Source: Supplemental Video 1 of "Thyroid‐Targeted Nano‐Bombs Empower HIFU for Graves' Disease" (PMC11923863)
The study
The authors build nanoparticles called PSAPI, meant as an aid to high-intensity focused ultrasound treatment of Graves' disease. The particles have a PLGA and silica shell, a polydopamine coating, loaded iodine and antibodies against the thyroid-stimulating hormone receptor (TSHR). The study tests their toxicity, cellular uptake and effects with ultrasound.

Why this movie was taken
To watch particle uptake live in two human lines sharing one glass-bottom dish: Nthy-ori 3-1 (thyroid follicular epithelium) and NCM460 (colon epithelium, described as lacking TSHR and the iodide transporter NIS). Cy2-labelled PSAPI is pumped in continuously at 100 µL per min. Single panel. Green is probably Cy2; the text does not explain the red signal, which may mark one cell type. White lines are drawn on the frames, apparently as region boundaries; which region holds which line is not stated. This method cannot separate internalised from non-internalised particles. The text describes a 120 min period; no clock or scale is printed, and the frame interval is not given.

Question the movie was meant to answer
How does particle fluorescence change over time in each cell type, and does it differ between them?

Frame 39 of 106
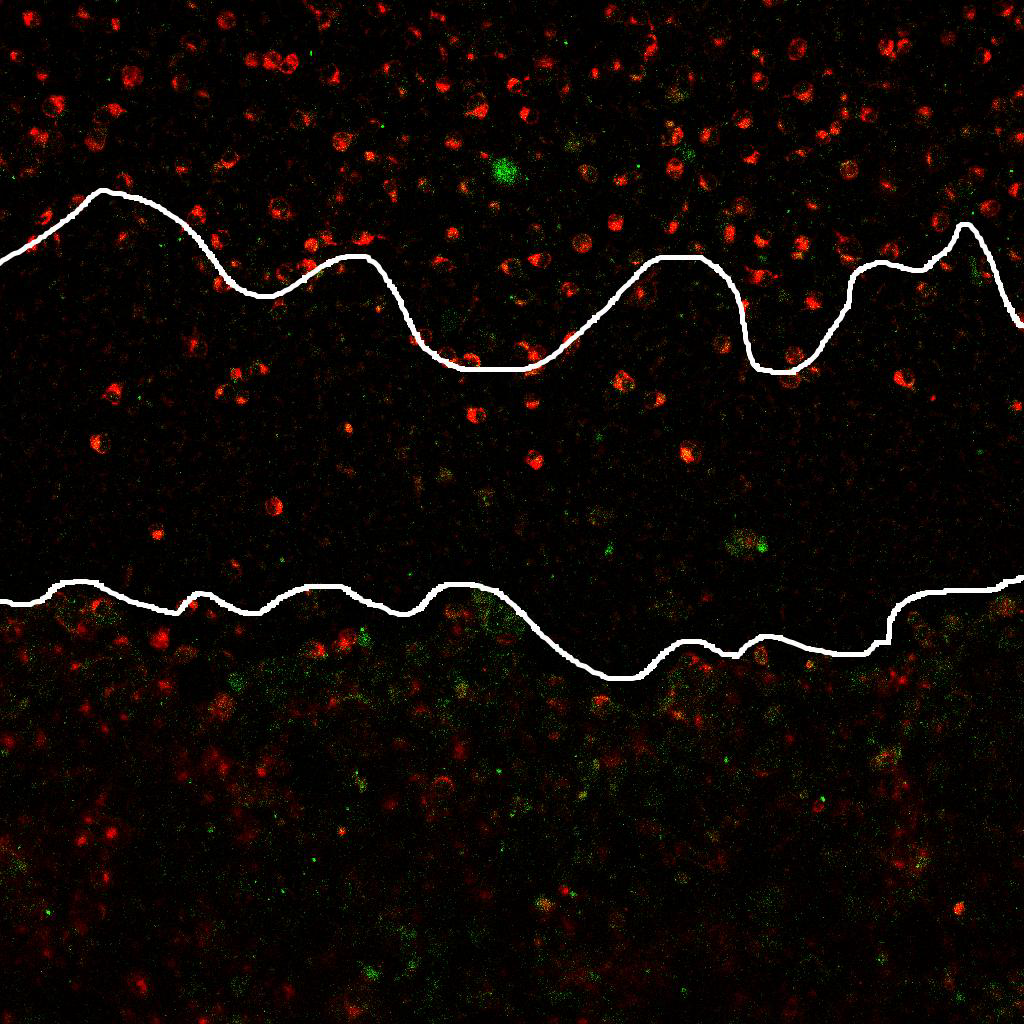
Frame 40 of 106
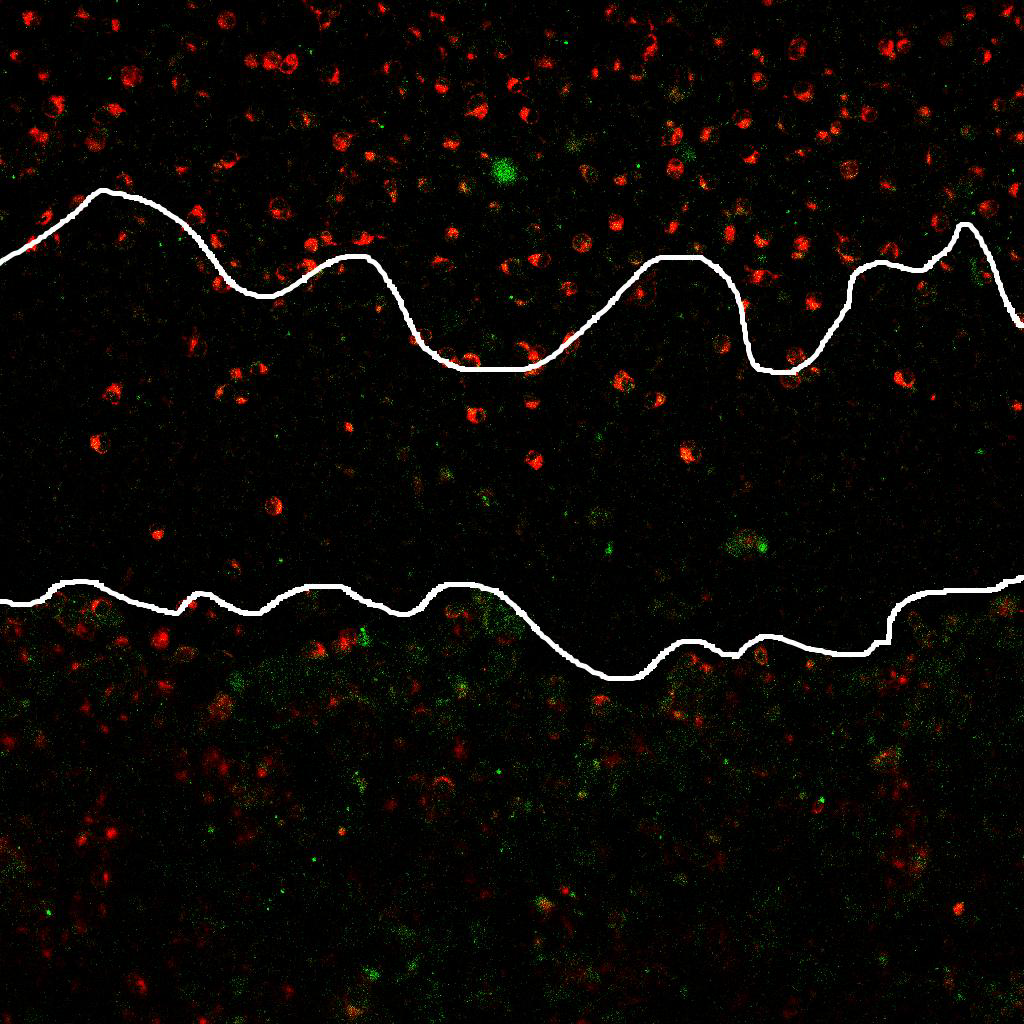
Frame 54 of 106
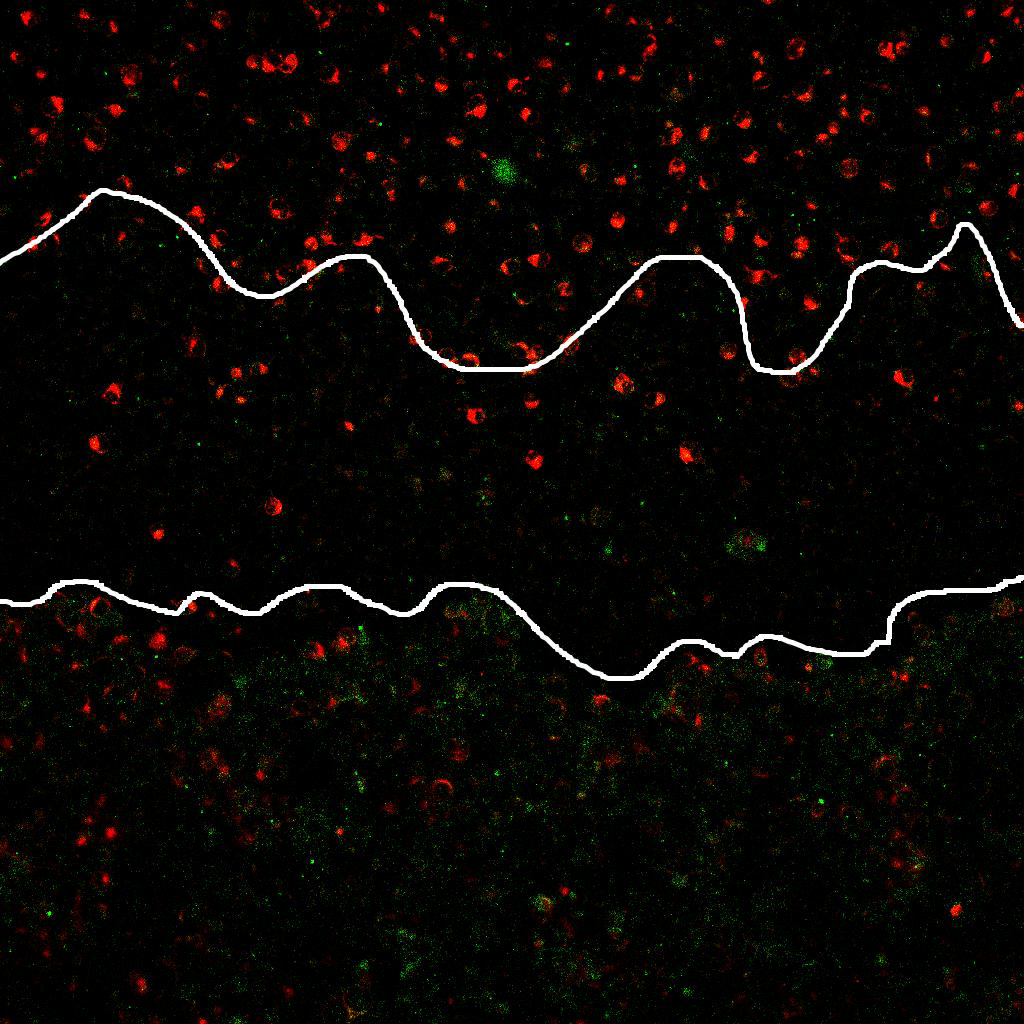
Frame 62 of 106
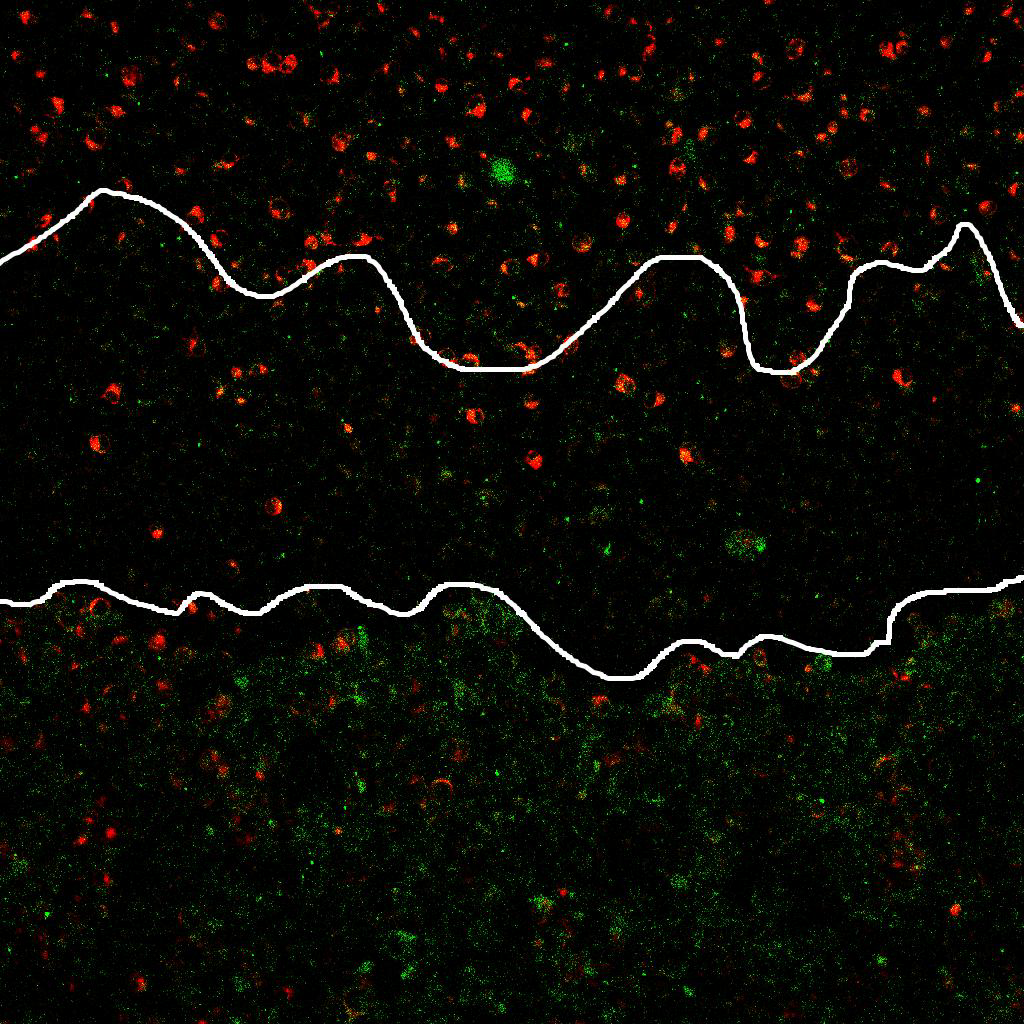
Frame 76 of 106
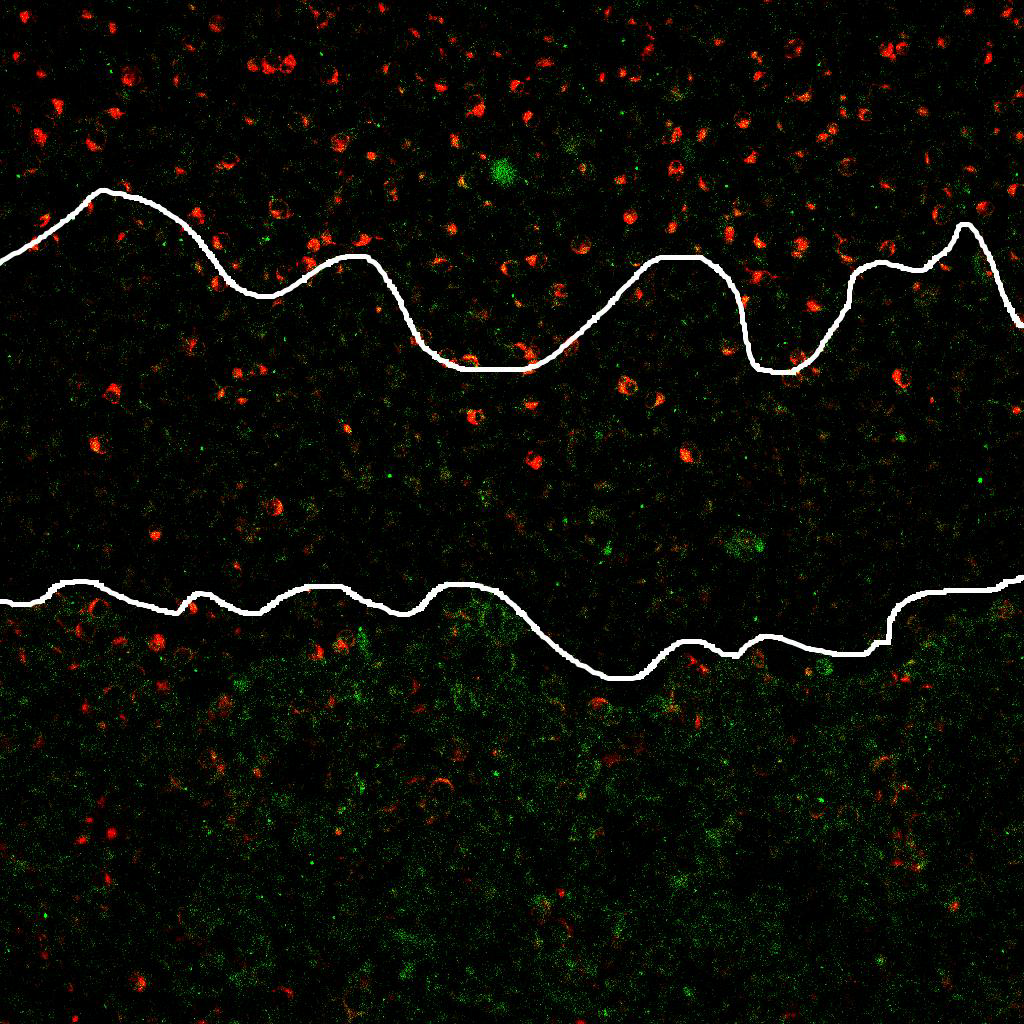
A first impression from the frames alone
One territory overtakes the other in Cy2 although both start in step. Seen: first deposits appear in both territories at frame 6, and the bright territory leads slightly until about frame 36. The dim territory then pulls ahead and ends at about 1.7 times the bright one. The late crossover shows that the difference lies in how fast particles build up, not in whether they bind. Inference: TSHR docking with receptor recycling, a denser cell layer, more sticky membrane, or slower particle delivery to one side could each cause it. Line identity is not stated, so the lead cannot be assigned to the thyroid cells.

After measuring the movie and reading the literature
Thyroid-side particle lead is real but already plotted
In this one dish, fluorescent particles do build up more over the thyroid cells, as the paper already plots, but the colon-cell area ends no clearly brighter than the strip between the two layers, so its signal cannot be read simply as uptake.

No control for receptor targeting exists in this movie, and there is no second dish, so what follows establishes a pattern in one field, not its cause.

The lower, WGA-dim layer overtakes the upper, WGA-bright one. Mean green crosses at frame 37 and ends 1.69 times higher below, or 1.80 times after subtracting frame 1. The bootstrap interval at frame 106 is 1.46-1.81, and the lower layer leads in 16 of 16 vertical strips at the end. The crossing time is looser: single strips cross between frames 7 and 47.

This is the paper's own result. Fig. 4a names the upper layer NCM460 and the lower Nthy-ori 3-1, and plots the same curves. The text reports the lead after 30-40 min and 1.8 times at the end. Images were taken each minute.

The first reader's mechanistic step is weaker. The upper layer's early lead depends largely on WGA-bright objects. With them masked the layers are statistically level at frames 12-21, and the lower leads by frame 31 (1.31, 1.13-1.51). Masking bright-green areas instead leaves the late crossing in place, so a delayed divergence survives, but it does not show that the layers differ in build-up rather than binding.

One caveat is unplotted. By the end the strip between the layers is as green as the NCM460 area: brighter in 13 of 16 strips raw and 15-16 of 16 masked, yet 0.94 of it near the border raw. There is a clear step in green at the Nthy-ori border and none at the NCM460 border. If the strip is bare glass, much of the NCM460-area signal may be background. That is untested: WGA-bright objects lie in the strip, brightfield is too small, and the drawn inlet runs along it, so it may receive more particles.

Acquisition artefacts occur: a jump at frame 12, a uniform 20% fall over frames 43-46 and a flash at 62. The published dip after 43 min matches that uniform fall, so it is probably not biology. None reproduces the regional difference.

Best reading: retention over this Nthy-ori layer above a particle background. Receptor or iodide-transporter targeting is plausible from the separate washed assay, but a denser or larger-surface layer is not excluded; density alters uptake per cell elsewhere, and deposition on cell-free dishes is expected. Fig. S9 could not be displayed. The finding is real in this dish, ordinary and already published.

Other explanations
1. Denser or more continuous lower layer with more accessible surface (about 30% as main cause). For: green is near-continuous below and speckled above. Against: lines take up plain PSP equally per cell in the washed assay. Untested here: cell outlines are not resolvable.
2. Uneven delivery or illumination (about 10% as main cause). For: Fig. 4a draws the inlet and outlet at the junction between the layers; f37 green over the bottom is highest near the gap (5.8) and falls to 2.6. Against: a step at the drawn bottom border, and bottom/top 1.9-3.1 in all 4 distance bands.
3. Acquisition change near the crossing (about 5%). For: red falls and sharpens over f36-40. Against: green falls equally in all regions over f43-46, and the masked ratio is already 1.31 at f31.
4. Red bleed-through: not the cause of the late lead, because the red-dim side leads; measured leak is about 0.034 x red.
5. Gap signal: particles on glass, or unlabelled or migrated cells? Open. New gap green correlates with new gap red (r=0.80), WGA-bright objects lie in the gap from frame 1, and the printed brightfield is too small.

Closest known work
Nearest: PMC11923863, the source (opened in passages): same movie, same lead, crossing and ratio. Left as new: only the gap comparison, a control point rather than a biological finding. PMC12075422 (opened in passages): one line (A549), silica uptake per cell about 50% higher at low density, linked to cell surface area; differs in being per cell, 6-48 h, no targeting. PMC3012653 (opened in passages): models and measures particles reaching dish bottoms, cell-free dishes included, so background deposition is expected; static medium, no two-line test. PMC7978323 (abstract only): antibody nanohybrids, 9-fold keratinocyte uptake; not a flow co-culture.

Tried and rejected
Red leak as cause of the crossing (moves it only to f36). Drift. Delivery gradient as sole cause (lead in 4 of 4 bands and 16 of 16 strips). A few bright green areas driving the lead (masked: 9.77 v 5.86). Cells advancing into the gap: its green does not rise toward the bottom border, but cells already there are not excluded. A count of red objects per area was discarded: smoothing next to the white lines makes false objects (inference). My earlier wording that the gap is higher than the NCM460 area was narrowed to 'comparable' after the near-border test. Searches found no closer paper.

